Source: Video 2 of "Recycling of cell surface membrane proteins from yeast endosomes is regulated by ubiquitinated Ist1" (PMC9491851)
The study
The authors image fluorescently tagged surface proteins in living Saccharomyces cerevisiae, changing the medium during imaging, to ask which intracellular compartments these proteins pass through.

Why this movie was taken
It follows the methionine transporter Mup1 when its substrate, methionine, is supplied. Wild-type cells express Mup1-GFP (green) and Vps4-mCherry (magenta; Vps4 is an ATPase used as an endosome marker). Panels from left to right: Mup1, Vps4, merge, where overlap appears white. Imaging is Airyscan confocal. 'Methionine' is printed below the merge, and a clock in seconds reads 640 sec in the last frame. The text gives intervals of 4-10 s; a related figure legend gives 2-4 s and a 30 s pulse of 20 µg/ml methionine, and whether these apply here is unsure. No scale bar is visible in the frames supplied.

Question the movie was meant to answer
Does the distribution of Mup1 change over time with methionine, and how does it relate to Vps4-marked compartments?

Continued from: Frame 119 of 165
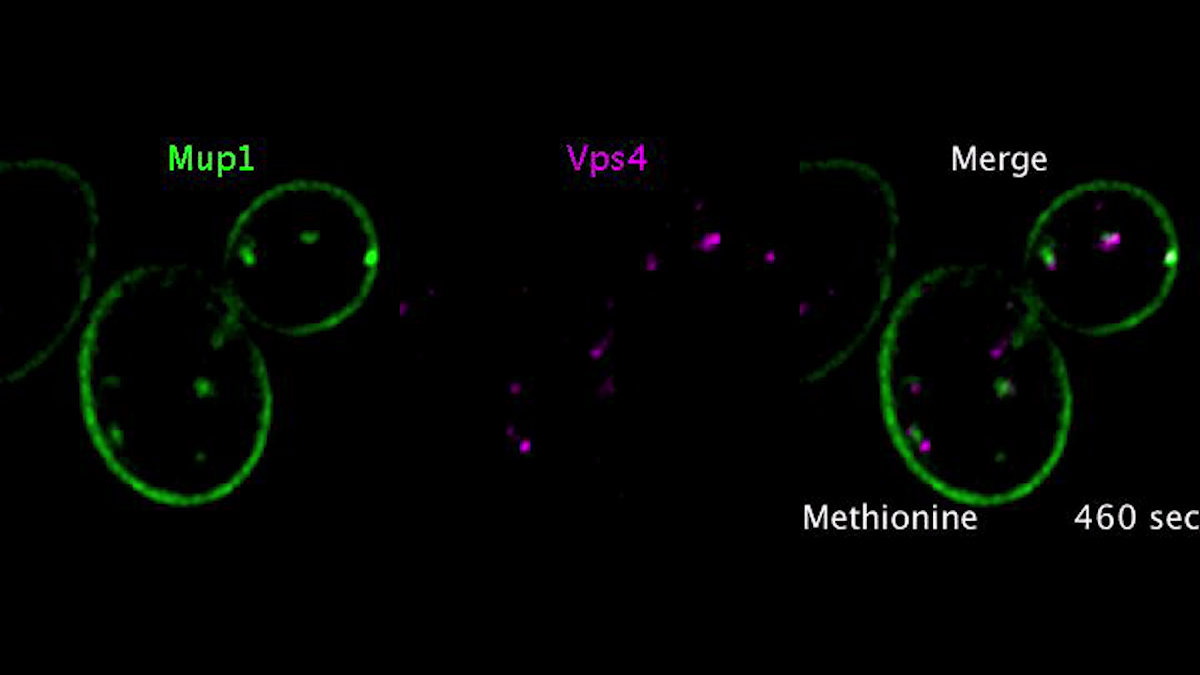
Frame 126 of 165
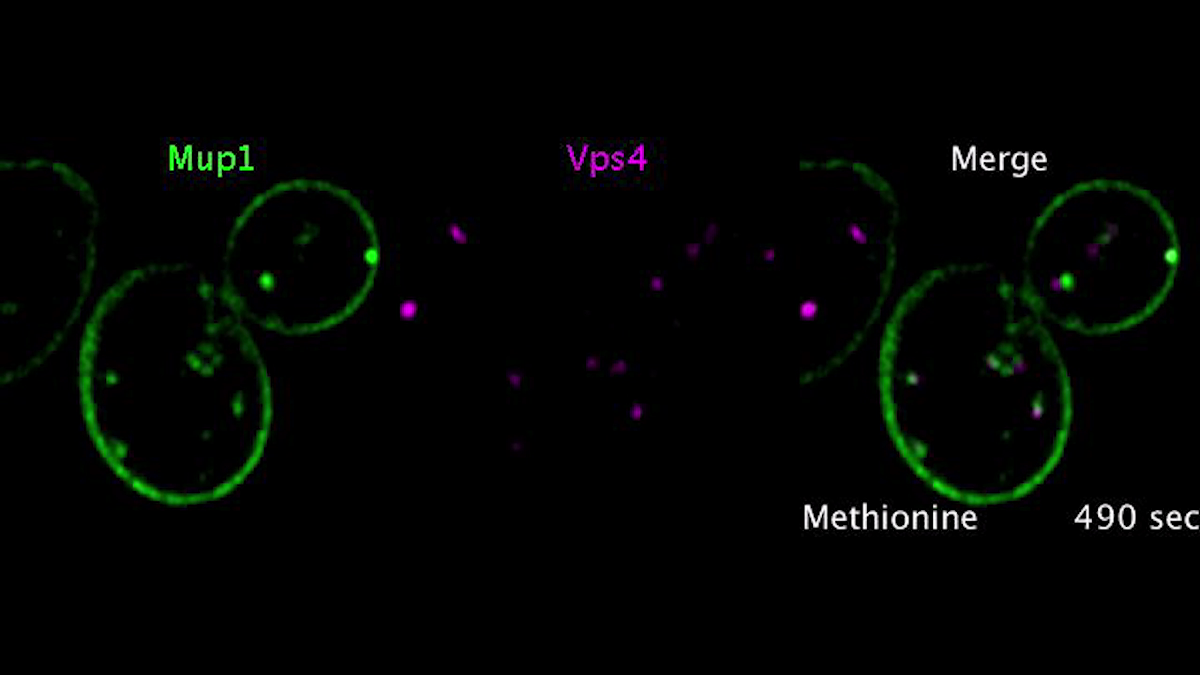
Endocytosed Mup1 is now spread over more internal compartments, and a substantial minority carry little or no Vps4. By 470 seconds the bud's interior holds a row of four small Mup1 spots, about half with Vps4 touching or beside them, and the mother has Mup1 spots clustered below the neck, with Vps4 among them. The Vps4-poor spots could be compartments upstream of, or alongside, the late endosomes, although part of the jump may come from movement through the section.

One pairing can be followed: near the mother's side membrane, a Mup1 spot and a Vps4 punctum stay together from 470 to 490 seconds, with Vps4 persistently at one edge. At 490 the bud's bright Mup1 spot has Vps4 beside it in a different direction, so a fixed channel shift cannot explain both. Attached compartments or endosomal subdomains fit better than chance contact, at least for the tracked pair.

At 490 Mup1 spots below the neck surround a dark centre, with Vps4 at two edges. This is probably an endosome cluster, but fusion or maturation is not resolved. The plasma membrane remains strongly labelled.

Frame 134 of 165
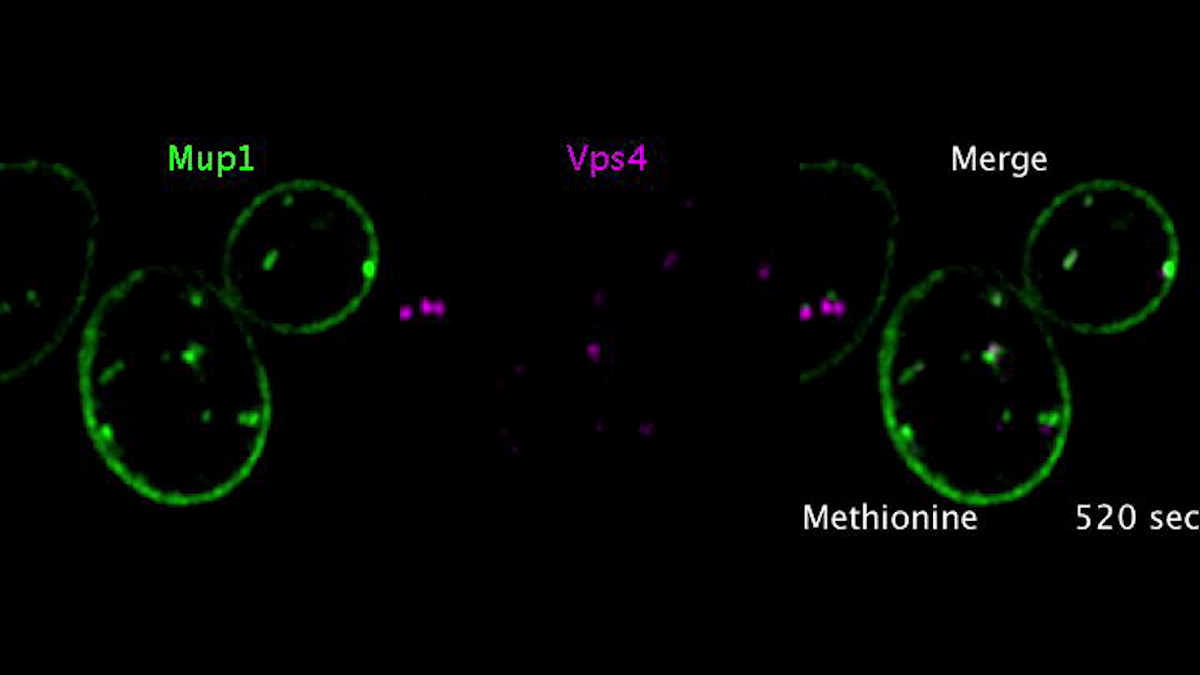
Internalised Mup1 is now concentrated in brighter structures, most of them touching or overlapping Vps4, so delivery to late endosomes is probably advancing. The mother's loose cluster below the neck becomes a compact bright spot by 500 seconds, a close pair at 510 and a bright clump overlapping Vps4 at 520. Endosomes may be gathering or fusing there, but movement through the section could also account for this.

In mother and bud, several Mup1 structures are elongated or paired, often with Vps4 at one end. They could be adjoining compartments, stretched endosomes or movement during exposure. The bud's inner Mup1 structure overlaps Vps4 at 500 seconds, almost lacks it at 510 and overlaps it again at 520. One Vps4-poor view is therefore weak evidence for an upstream compartment, weakening my last note; on yeast endosomes, ESCRT-III assemblies with their Vps4 last only 3-45 seconds (PMC5665648), so Vps4 can turn over between these images.

At the neck, where the outline was open until about 390 seconds, Mup1-labelled membrane now runs between mother and bud. Septation would explain it, and slow drift of the plane could too. The neighbour's bright Vps4 endosomes now also carry faint Mup1. The plasma membrane still holds most of the transporter.

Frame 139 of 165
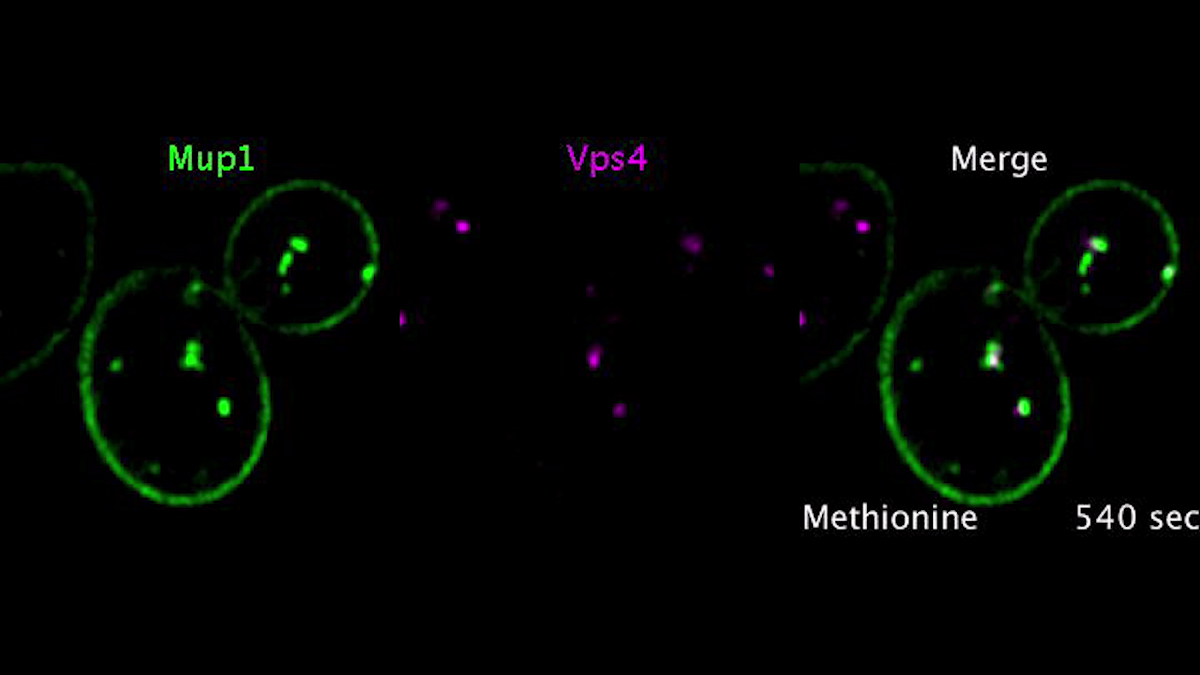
Much of the internalised Mup1 is now probably reaching or collecting at late endosomes, while the plasma membrane still keeps a large share. In the mother, a compact Mup1 structure beneath the side membrane overlaps a bright Vps4 punctum at 530 seconds. By 540 a Mup1 structure there remains bright, but Vps4 is weaker and mostly at one edge. Vps4 may be cycling off, or the two may have moved apart within the section.

The clump below the neck blurs and dims at 530, then looks bright and multi-lobed with strong Vps4 at 540, so it probably moved in depth. In the bud, one inner structure gives way to two bright ones, but only the upper has clear Vps4. This could be separation or arrival of another compartment.

A Vps4 punctum just inside the mother's membrane at the neck coincides with Mup1 at 530. It need not be the neck endosome seen earlier, which dropped out of reliable view around 400 seconds, and nearby membrane limits confidence. The neighbour's bright Vps4 endosomes lack clear Mup1 at 540, so my earlier suggestion that its endosomes now carry cargo was too general.

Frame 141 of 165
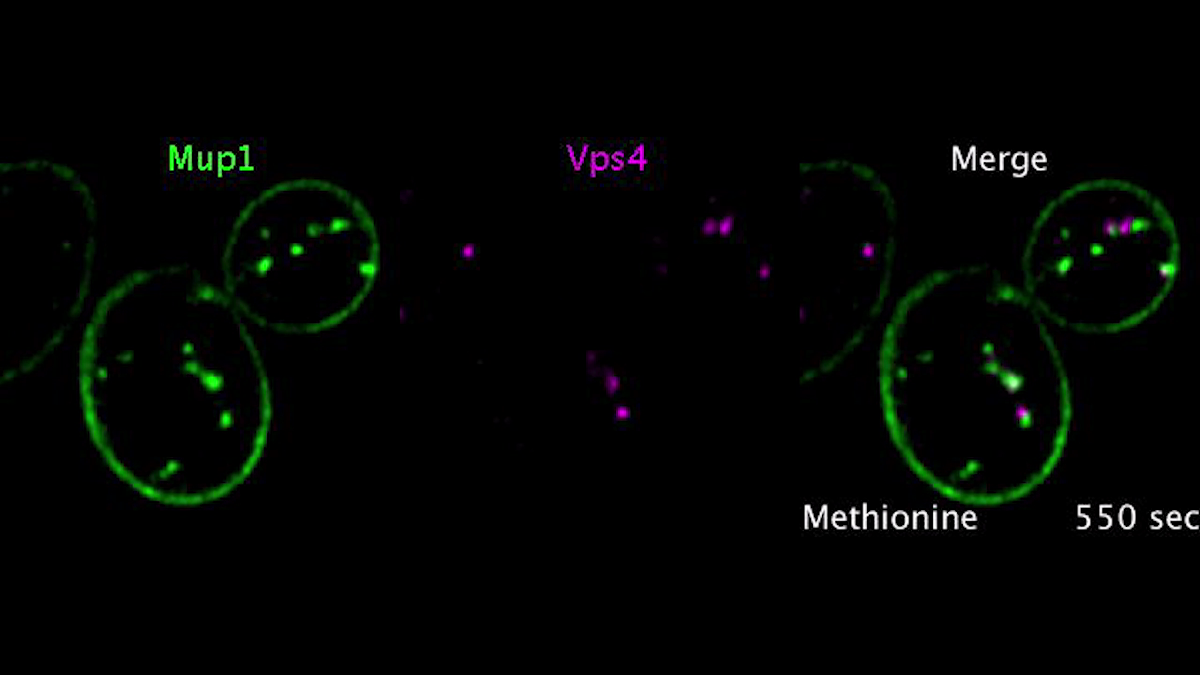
Internalised Mup1 is now spread over more separate compartments, with Vps4 on only some of them. In the mother, the compact clump below the neck gives way to a short chain reaching toward the side membrane, and strong Vps4 overlaps mainly its brightest member. The clump may have been clustered endosomes now moving apart, so its earlier compaction need not have been fusion. In the bud, the two bright inner structures are replaced by scattered Mup1 spots. Those nearer the neck lack clear Vps4, while two Vps4 puncta on the far side adjoin or partly overlap Mup1. Ten seconds is too short to credit this redistribution to new endocytosis; movement through the section explains much of it.

Beneath the mother's side membrane, Vps4 is bright again at the Mup1 structure's edge, so its dimming at 540 seconds was not lasting release. Several Vps4 signals now sit on the same side of Mup1, so a shift between exposures could contribute. The plasma membrane still holds abundant Mup1.

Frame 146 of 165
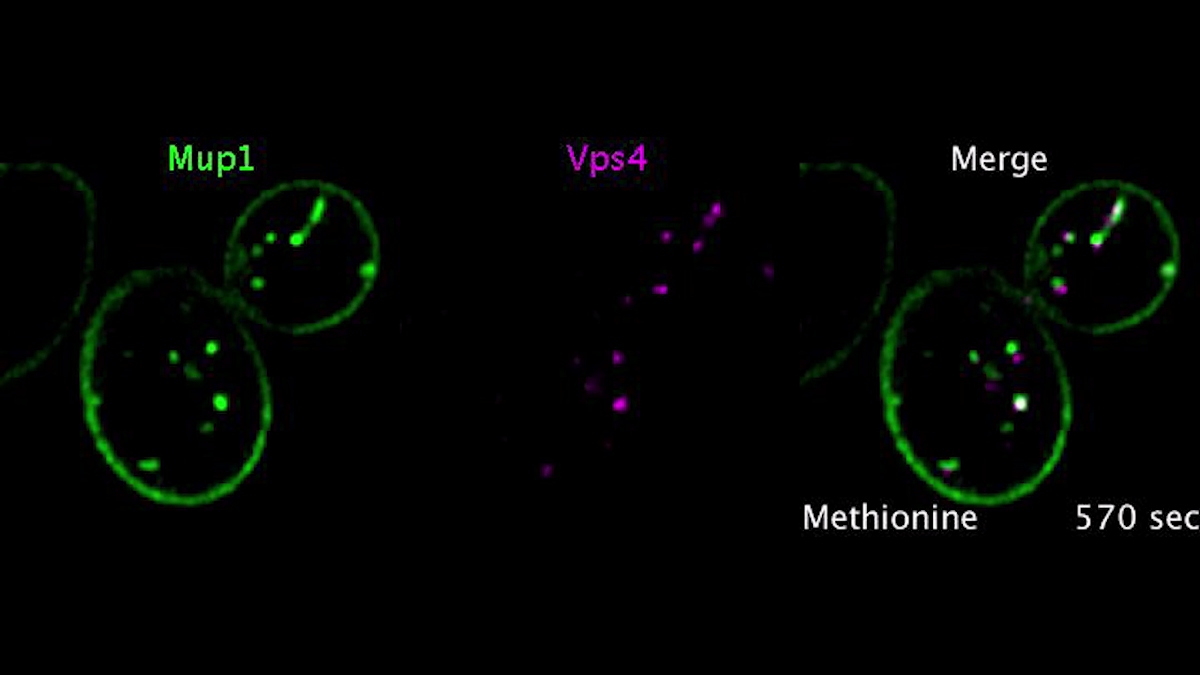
More of the bud's internalised Mup1 now coincides with or adjoins Vps4, consistent with cargo in late endosomes or compartments docking with them. Near the neck, a Mup1 spot lacking Vps4 at 550 seconds overlaps it at 560 and has it at one edge by 570. Vps4 may have been recruited to drive ESCRT sorting, but movement in depth could equally reveal it.

Separate Mup1 spots deeper in the bud become one elongated structure by 570, with Vps4 at its outer part and just beyond its inner end. It could be a tubule, aligned endosomes or motion during scanning; fusion is not resolved.

In the mother, two bright Mup1 structures each pair with Vps4 at 560, but only one strongly overlapping structure remains by 570, so merging and exit from the section are both possible. Vps4 lies on different sides of different Mup1 spots, so a shared shift between exposures cannot explain every offset. Averaged over many pairs, though, Vps4 does sit slightly to the same side of Mup1 in both cells, so small edge offsets should not be read as endosomal subdomains. The plasma membrane remains strongly labelled.

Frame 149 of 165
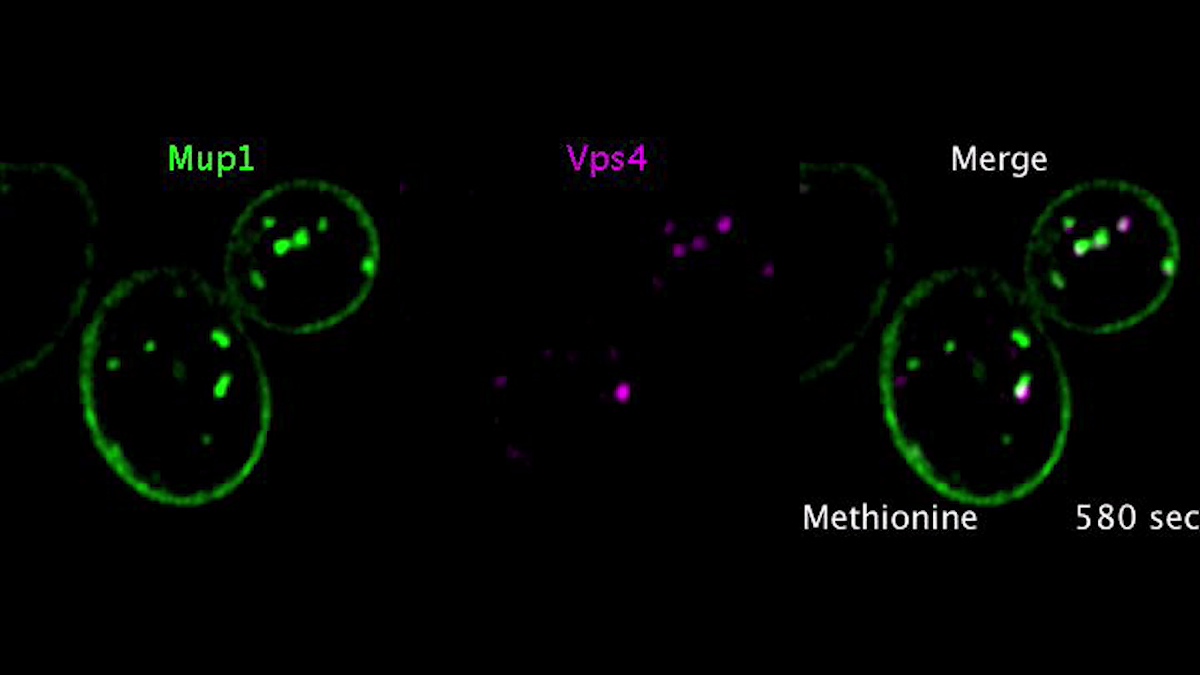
Mup1 is now held mainly in Vps4-positive endosomes in the bud, and its stretched structure at 570 seconds was probably several endosomes briefly lined up rather than one stable tubule. By 580 it gives way to two bright, touching Mup1 lobes, each with Vps4, and a separate, dimmer Mup1 spot with stronger Vps4. The lobes could be docked endosomes or one dividing or fusing, since their connection is near the resolution limit. The differing Mup1-to-Vps4 ratios suggest unequal cargo loads or different stages of ESCRT activity.

Not every pairing lasts. The Mup1 spot near the neck is stretched and has almost lost Vps4, so my suggestion of recruitment there is weaker; Vps4 cycling or movement in depth fits too. In the mother, one elongated Mup1 structure retains strong Vps4 while its bright neighbour has little.

The bud's Mup1 spot at the rim still has Vps4 beside it, suggesting a tethered endosome. The plasma membrane remains clearly labelled.

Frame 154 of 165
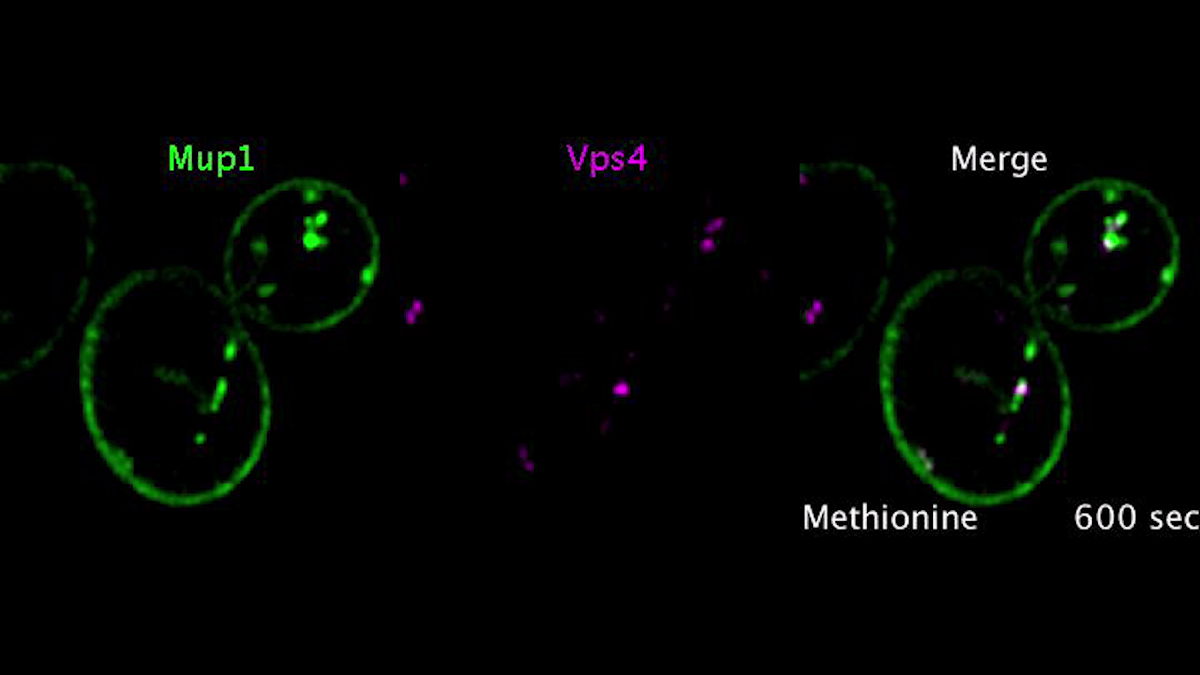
Mup1-loaded endosomes in the bud are probably gathering into a cluster, without clear evidence of lasting fusion. The two touching Mup1 lobes look like one compact, Vps4-positive body at 590 seconds, but by 600 several lobes are visible again, with two strong Vps4 signals among them. Endosomes could dock, or simply overlap in this section, and still remain separate; a multi-lobed endosome is also possible.

In the mother, Mup1 structures beneath the side membrane form a nearly continuous chain at 590 and separate again by 600, leaving strong Vps4 mainly on one member. Faint Mup1 threads without clear Vps4 also appear in both cells. They could be tubular endosomal membrane, but the wavy one in the mother may be a compartment moving during scanning.

The bud's Mup1 spot at the rim persists while its Vps4 weakens but stays detectable. Earlier the Mup1 spot and Vps4 slid along the rim together, which fits a mobile, Mup1-loaded endosome held close to the membrane, with changing Vps4, better than a fixed membrane patch. The plasma membrane still retains abundant Mup1.

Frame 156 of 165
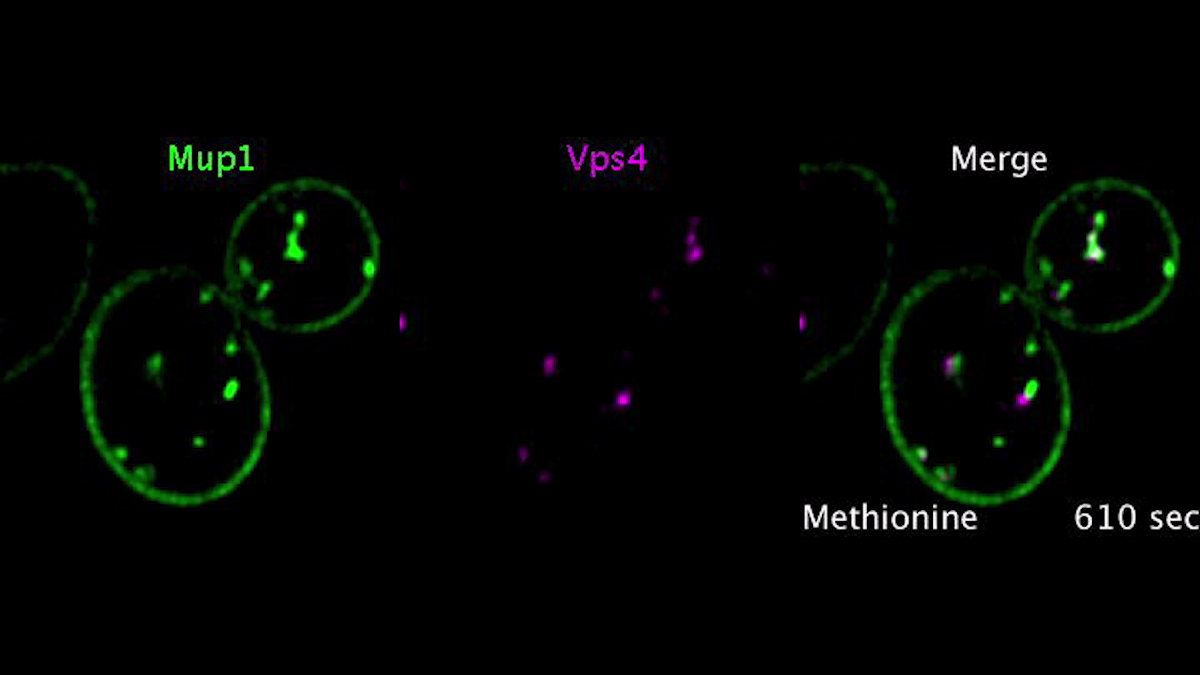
Internalised Mup1 remains concentrated in endosome clusters, and one of the mother's faint threads was probably a moving endosome rather than a tubule. The wavy thread at 600 seconds is replaced by a compact Mup1 spot with a short tail and Vps4 at its edge. Faint Vps4 already lay along the thread, so I was too quick to call it Vps4-free.

In the bud, the lobes now form one elongated Mup1 body with Vps4 along its length. They stay together but rearrange within 10 seconds, which fits docked endosomes better than a single fixed compartment; fusion remains unresolved.

Beneath the mother's side membrane, an elongated Mup1 structure becomes compact while Vps4 moves from overlap to its edge, so Vps4 contact with a given compartment still fluctuates or shifts with movement. On the opposite side, two Mup1 spots just inside the rim each overlap or adjoin Vps4, suggesting that peripheral endosomes also carry cargo. The plasma membrane still retains abundant Mup1.

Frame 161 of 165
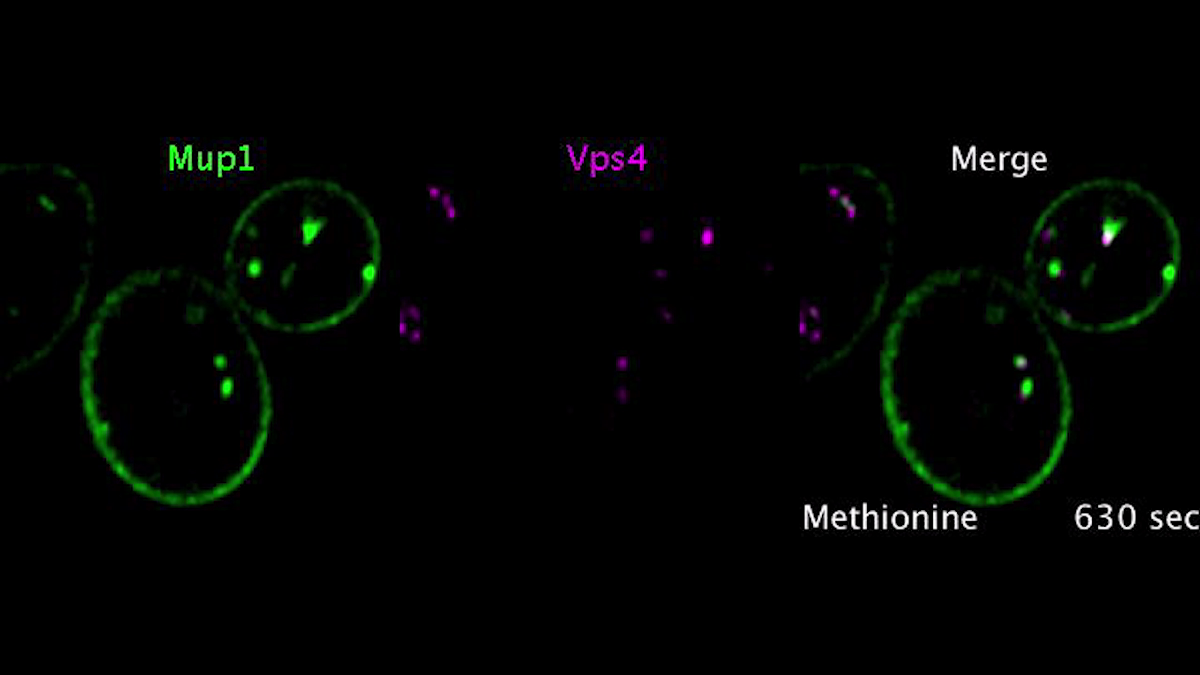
Mup1-loaded endosomes keep rearranging while their Vps4 content fluctuates. Beneath the mother's side membrane, an elongated Mup1 structure has Vps4 at its edge at 610 seconds and strong overlap on its lower lobe at 620. By 630 two separate spots remain: the upper overlaps weaker Vps4, while the brighter lower one has only a trace at its edge. The two probably docked and parted, as lasting fusion would not readily give this sequence, though movement in depth could contribute.

In the bud, the elongated body draws into a compact wedge as Vps4 becomes confined to one tip. At the bud's rim, Vps4 strengthens at 620 and weakens by 630 without vanishing, while the Mup1 site persists, so the amount of Vps4 on that compartment varies rather than switching on and off.

The neighbour now has a Mup1 streak partly overlapping a chain of Vps4 puncta, reviving the idea that some of its endosomes carry cargo. Fewer internal Mup1 spots in the mother need not mean degradation: no Mup1-filled vacuole is evident, and the spots may have left the section.

